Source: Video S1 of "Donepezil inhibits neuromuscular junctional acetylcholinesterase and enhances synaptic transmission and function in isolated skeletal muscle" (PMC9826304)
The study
The authors add donepezil, an Alzheimer's drug that blocks acetylcholinesterase, to isolated mouse nerve-muscle preparations and measure enzyme activity, muscle force, synaptic potentials and, in a preliminary test, calcium.

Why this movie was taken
It is the calcium imaging test. It shows the endplate region of one flexor digitorum brevis (FDB) fibre from an adult mouse (CD01 or C57BlWldS; which is not stated), loaded with the calcium indicator Fluo4 (brighter when calcium rises). The preparation had been in 1 μM donepezil for about one hour, with μ-conotoxin GIIIB to block muscle action potentials. The tibial nerve is stimulated for 2 s at 20 Hz; the frame where this starts is not given. Single panel, false colour, scale not explained. Recorded at 100 frames per second, so 400 frames would be about 4 s if none were dropped. No clock or scale bar. Sideways movement was digitally corrected for analysis; whether this file is corrected is not stated.

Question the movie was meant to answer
Does calcium signal in the fibre change around nerve stimulation in donepezil and, if so, where and with what time course?

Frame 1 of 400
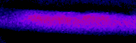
The endplate is where a motor nerve terminal meets a single muscle fibre. Normally each nerve impulse releases acetylcholine, which opens nicotinic receptors in the fibre's membrane. The inward current, mostly sodium with a little calcium, depolarises the endplate, and acetylcholinesterase then destroys the transmitter within milliseconds. The depolarisation usually triggers a muscle action potential that releases calcium from the sarcoplasmic reticulum along the whole fibre, making it contract. Here μ-conotoxin blocks the muscle sodium channels, so that fibre-wide release should be absent, while donepezil should let acetylcholine act longer and spread to more receptors. The 20 Hz train therefore asks whether endplate activity alone raises calcium, through the receptors or by local depolarisation releasing stored calcium.

For now the fibre looks quiet, probably at rest, although one frame cannot prove that stimulation has not begun. Fluo4 signal is diffuse, with no sharp hot spot that would mark active receptors. It is somewhat stronger along the fibre's central axis and weaker toward its edges and one end. Because Fluo4 brightness also depends on fibre thickness, dye loading and focus, this gradient need not mean higher calcium there. The endplate itself cannot be picked out, so only a change over time can reveal it.

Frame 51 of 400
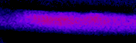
The fibre holds its calcium steady over what would be about half a second. Fluo4 signal keeps the same diffuse, axis-weighted pattern, and its fine mottling reshuffles from frame to frame as noise does, with no patch brightening progressively and no wave travelling along the fibre. The fibre's edges also stay in place, so there is no sign of contraction.

This is most likely the resting baseline before the train. If stimulation had already begun, up to about ten impulses could have arrived without raising calcium enough to see. The steadiness also suggests that an hour in donepezil has not left this fibre with obvious spontaneous calcium waves. Single quanta of acetylcholine are probably still being released now and then, as at other resting mouse endplates, but any calcium they admit would be too small or brief to stand out here. The persistent axial gradient fits fibre thickness, dye or focus better than local calcium activity.

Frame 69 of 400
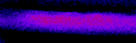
The fibre still shows no calcium response over this further stretch of about 0.2 s. Fluo4 signal varies only as much as neighbouring frames flicker. Brief specks near the dimmer end appear in different places without persisting or spreading, so they look like noise rather than local calcium release. The fibre's outline also stays put.

At 20 Hz this interval would hold about four nerve impulses. In other work on mouse FDB fibres, a single action potential floods the whole fibre with calcium within milliseconds, and Fluo4 takes tens of milliseconds or longer to recover, so a response of that kind should have stood out here. Its absence means either that the train has not begun, which still seems likelier, or that μ-conotoxin is blocking muscle action potentials and any endplate calcium entry is too small to see so far. These frames cannot separate the two, so they don't yet test donepezil's effect.

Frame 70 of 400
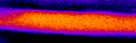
The fibre has abruptly raised its calcium along the whole visible segment, within one frame (about 10 ms if none were dropped). Fluo4 signal jumps far beyond the earlier flicker. The dimmer end rises too, keeping its old gradient, and no endplate hot spot stands out. Calcium entering through nicotinic receptors could diffuse only micrometres in this time, so it probably cannot explain the spread. Depolarisation triggering sarcoplasmic reticulum release along the fibre fits better, and the onset suggests that the train has just begun.

My first note's expectation of no fibre-wide release now looks wrong, unless the signal is an artefact. Either μ-conotoxin block is incomplete and an action potential fired, or a large endplate potential spread passively through this short fibre and triggered release. The adjacent tissue also brightens slightly, perhaps from its own response or scattered light, but the dark background barely changes, which argues against a simple illumination jump. No clear contraction shows yet, and donepezil's contribution cannot be judged without a control.

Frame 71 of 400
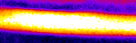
The fibre's calcium signal is still climbing steeply along the whole visible segment, so the rise takes at least two frames, roughly 10 to 20 ms. At 20 Hz the next impulse would come about 50 ms after the first, so both steps probably belong to one nerve impulse: the sarcoplasmic reticulum releases calcium within milliseconds, the previous exposure may have caught only part of this, and Fluo4 lags slightly. The dimmer end rises with the rest, with no travelling front, which again favours release triggered by depolarisation over diffusion from the endplate. The core now reaches the top of the display, so an endplate hot spot or the true peak could be hidden.

The adjacent tissue brightens more clearly, probably from neighbouring fibres responding or scattered light. The dark background now rises too, which weakens my earlier argument against an illumination change. The fibre looks slightly wider because its edges brighten, and no clear contraction shows.

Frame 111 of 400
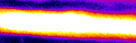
The fibre keeps its calcium high for what would be about 0.4 s, so release is probably outpacing reuptake into the sarcoplasmic reticulum. With the core at the top of the display, its true course is hidden, but the flanks and adjacent tissue can still be read. There Fluo4 signal climbs in small steps, in phase, about every second frame (73, 75, 77 and on), as if each nerve impulse adds a pulse of release. The quiet baseline had no such beat, which argues against lamp flicker. Two frames would be about 20 ms, or 50 impulses per second rather than 20, so the train may be faster or the frames further apart than described. The dim end of the resting fibre reaches the display maximum within about 0.2 s. The adjacent tissue settles back while the fibre does not, which argues against the illumination change I left open.

A local bulge has appeared on one flank within about 70 ms and then stays in place. This may be the endplate, either with extra calcium where donepezil prolongs acetylcholine action, or with sarcomeres shortening locally and thickening the fibre. The opposite edge also moves outward, fitting contraction, although brightening could contribute. A blank margin at frames 72 to 74 suggests that sideways movement was digitally corrected, so some motion may be hidden. No endplate marker confirms the site, and without a control donepezil's role remains a guess.

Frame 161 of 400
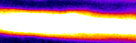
The fibre is holding its raised calcium about 0.9 s after onset, with no sign of recovery. The very bright core widens only slightly further, mainly along the flank opposite the bulge, while Fluo4 signal in the readable flanks is still creeping up. Sarcoplasmic reticulum release therefore probably still slightly exceeds pumping back, and cytosolic buffers such as parvalbumin may be filling, although thickening or movement could also brighten the flanks. The beat at about every second frame continues, so the fibre is probably still being driven impulse by impulse rather than sitting in a passive plateau.

The adjacent tissue keeps dimming while the fibre does not. This makes light scattered from the fibre a poor explanation for all of its earlier brightening; neighbouring fibres may have responded more briefly, perhaps because μ-conotoxin block or endplate depolarisation differs between them.

The flank bulge stays in place without relaxing or travelling, which fits sustained local shortening, possibly at the endplate, better than a twitch. If the train began near frame 70 and lasts 2 s, it should end near frame 270, when any delayed recovery would show.

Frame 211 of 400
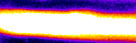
The fibre keeps its calcium high at what would be about 1.4 s after onset, with no sign of recovery. Fluo4 signal in the readable flanks still edges upward, more slowly than before, and the saturated core broadens slightly toward the end opposite the one that was dim at rest. Sarcoplasmic reticulum release thus probably continues while cytosolic buffers fill. At the end that was dim at rest, the core narrows a little instead, so this is not a uniform further rise. The beat at about every second frame is still there, which suggests that the junction has not stopped following the train, although saturation could hide a partial decline in the core.

The flank bulge keeps its shape but slides by roughly a seventh of the fibre's width, away from the end that was dim at rest. Together with the changed taper at that end, this suggests a small shift of the fibre, from uneven shortening or drift, rather than calcium spreading along it. Such movement could also explain part of the broadening. Adjacent tissue beside the opposite end fades a little more, so its signal still does not follow the fibre's.

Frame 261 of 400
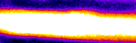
The fibre sustains its high calcium to what would be about 1.9 s after onset, nearly the end of a 2 s train that began at frame 70. Fluo4 signal in the flanks, which are below the top of the display, rises by only a few per cent and their width barely changes, so a large hidden fall in the core is unlikely, although a modest one could still escape notice. Sarcoplasmic reticulum release and reuptake therefore now seem roughly balanced. In other work, transmitter release per impulse runs down during trains, and lingering acetylcholine can desensitise receptors; if either is happening here, it has not visibly ended the response. The beat at about every second frame persists, so the fibre is probably still responding to successive impulses. Its apparent size waxes and wanes because it repeats at almost exactly half the frame rate, so that waxing says nothing about transmitter output.

The flank bulge persists in nearly the same place, fitting continued local shortening. The slight narrowing at the end that was dim at rest partly reverses, while the opposite end hardly changes, so no new calcium gradient is developing. How quickly the signal falls after stimulation stops remains untested.

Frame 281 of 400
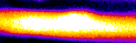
The fibre has begun clearing its calcium, about when a 2 s train starting near frame 70 should end, which supports that timing. Its flanks and the adjacent tissue hold their Fluo4 signal, with the beat, to about frame 271. They start to fall at 272 and then drop steeply, so loss of the beat and onset of clearance coincide, as expected if the last nerve impulse has just passed. The saturated core gives way a few frames later, mainly because its signal must first drop into the display range. With release no longer renewed, sarcoplasmic reticulum pumps and buffers such as parvalbumin can probably outpace it.

The fall is uneven: both ends drop below the display maximum first, while calcium signal stays highest beside the flank bulge, with a weaker extension along the axis. No such hot spot stood out during the rise, so this may be the endplate, where lingering acetylcholine could keep calcium entry or release going. In other mouse FDB fibres treated with the acetylcholinesterase inhibitor omethoate and the same toxin, endplate Fluo4 signal also outlasted the train [PMC9361872]. Local thickening or a higher hidden peak could also make this region leave saturation last. The bulge has not visibly relaxed. Surrounding tissue dims too, so some of its signal may be light from the fibre, but the uneven fall argues against a simple illumination drop.

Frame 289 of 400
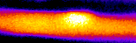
The fibre goes on clearing calcium along its length while a local excess persists beneath the flank bulge. Over about 80 ms, Fluo4 signal away from the bulge drops below the display maximum, quickly at first and then more slowly, as expected when sarcoplasmic reticulum pumps draw down a load no longer being renewed. The weaker axial extension fades too, leaving one compact, off-axis focus. It is now shrinking and turning grainy, so calcium there is probably falling as well, only later or from a higher peak.

The focus is roughly as long as the fibre is wide, a plausible size for a mouse endplate, which strengthens that reading. Acetylcholine surviving under donepezil could prolong calcium entry through nicotinic receptors, or depolarisation-driven release, there. Slower local clearance is also possible. The bulge persists, fitting shortening sustained by this calcium, but its extra thickness must add some brightness. Saturation may have hidden the focus throughout the plateau.

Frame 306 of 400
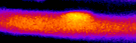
The fibre keeps lowering its calcium over about 170 ms, and the focus under the bulge now clearly declines too. Its Fluo4 signal leaves the display maximum by about frame 297, so its profile can then be read: strongest beneath the bulging flank, about a quarter of the way into the fibre, and fading inward. Away from the bulge the fall is slower than just after the train, probably because sarcoplasmic reticulum pumps slow as free calcium drops and buffers such as parvalbumin give calcium back.

That surface-weighted gradient strengthens the endplate reading, since calcium entry or local release driven by lingering acetylcholine would start at the membrane there. Yet some 0.35 s after the presumed last impulse, the excess could equally be leftover calcium clearing slowly, perhaps because junctional sarcoplasm holds few pumps. The bulge has hardly flattened, so local shortening probably persists, and its thickness still exaggerates the signal. Whether donepezil prolongs this tail needs an untreated fibre.

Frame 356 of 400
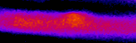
The fibre is now drawing down its endplate excess and beginning to relax there. Over about 0.5 s, Fluo4 signal falls gradually along the whole segment, but more beneath the bulge than along the axis toward the end that was dim at rest, so the excess over that axis shrinks to about a fifth. The focus narrows mainly from the side facing the opposite end. Its peak moves inward only about as far as the bulging edge itself retreats. This evening out suggests that local calcium supply has largely stopped, leaving pumps, buffers and diffusion to remove what remains.

The bulge flattens modestly, mostly in the second half of the interval, and its edge retreats more than the same fibre edge toward the end that was dim at rest, so dimming alone is a poor explanation. Locally shortened sarcomeres are probably re-lengthening as calcium leaves troponin; the resulting thinning would remove some signal too. By about 0.85 s after the presumed last impulse, this favours clearing leftover calcium over continuing acetylcholine-driven entry, which I had left open, although a weak residual drive remains possible.

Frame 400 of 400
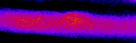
The fibre is in the slow tail of recovery, and its presumed endplate has nearly lost its calcium excess. Over about 0.44 s, Fluo4 signal beneath the bulge falls to only slightly above the axial region toward the end that was dim at rest, which fades less. Most of the drop comes in the first half; the last 0.15 s or so barely exceeds flicker. Pumps working at low free calcium, with buffers giving calcium back, would produce such a tail, and no renewed local rise suggests continuing acetylcholine action.

The bulge is lower but still there about 1.3 s after the presumed last impulse, so the fibre has probably not fully relaxed, and its remaining thickness may explain much of the residual focus.

Overall, calcium rose along the whole visible segment within 10 to 20 ms, stayed high with a small beat about every second frame through the presumed train, and lingered longest at one site. Saturation hid the peak, and without an endplate marker or untreated fibre, neither the site's identity nor donepezil's role is established.

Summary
Each nerve impulse releases acetylcholine, which opens nicotinic receptors and depolarises the endplate until acetylcholinesterase destroys it. Depolarisation of the fibre releases sarcoplasmic reticulum calcium, which pumps then retrieve. Assuming 100 frames per second, this fibre held steady calcium for 0.7 s. At frame 70 Fluo4 signal jumped along the whole visible segment within 10 to 20 ms, too fast for diffusion from one site, so depolarisation-driven release is likely. Within about 70 ms one flank bulged, probably by local shortening. Calcium stayed high for about 2 s, matching a train starting near 0.7 s. Saturation hid the peak, but the flanks rippled about every second frame, probably once per impulse.

The ripple ended near frame 271 and calcium fell steeply from frame 272 (2.7 s), leaving a focus beneath the bulge, probably the endplate. The focus left saturation by about frame 297 (3.0 s), then faded slowly with partial flattening of the bulge. At frame 400 (4.0 s) the fibre was still brighter than at rest, so neither calcium nor shape had clearly recovered.

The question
Partly. Calcium signal in the fibre does change in donepezil, around what is presumably the nerve train. It rises along the whole visible segment at frames 70 to 71, stays high and rippling to about frame 271, then falls over more than a second. It lasts longest at one compact site beneath the bulge, seen best at frames 281 to 306 and nearly gone by frame 400. Peak size and any focus during the plateau are hidden by saturation. Stimulus timing is inferred, the endplate is unmarked, and thickening or movement adds to the signal. In other mouse FDB work, calcium signal in untreated fibres was limited to the train, μ-conotoxin alone abolished it, and the acetylcholinesterase inhibitor omethoate with the toxin gave endplate signals that outlasted the train [PMC9361872]. The late focus here resembles that inhibitor effect. Without an untreated fibre, the movie cannot show that donepezil causes or prolongs any of this.

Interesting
First, calcium rose fibre-wide despite μ-conotoxin, whereas the omethoate signals were local. Residual action potentials, or endplate potentials spreading passively along a short fibre, could each trigger release. I am fairly confident of the rise, not its cause. Recording membrane potential during imaging, then adding more toxin or a nicotinic blocker, would separate them.

Second, the ripple repeats about every two frames, close to 50 per second at 100 frames per second, not the stated 20. It is absent before and after the response, so lamp flicker is unlikely. Either stimulation was near 50 Hz, which also fits 2 s of raised calcium, or the frames are about 25 ms apart and the response lasted nearly 5 s. I am confident of the ripple, less of the reason. A recorded stimulus marker and faster imaging below saturation would settle it.

Third, the flank bulge outlasted the presumed train by over a second. It could be a local contracture at the endplate, an early sign of excess cholinergic drive. I am moderately confident of local shortening, less of the site. Labelled α-bungarotoxin applied after imaging, sarcomere-length imaging and a myosin inhibitor would test it.

Fourth, the end that was dimmest at rest (frame 1) finishes at least as bright as the opposite end (frame 400). Calcium may clear unevenly along the fibre, but tilt, sliding or refocusing seems likelier; confidence in uneven clearance is low. Ratiometric dye with volume imaging, with and without contraction, would decide.

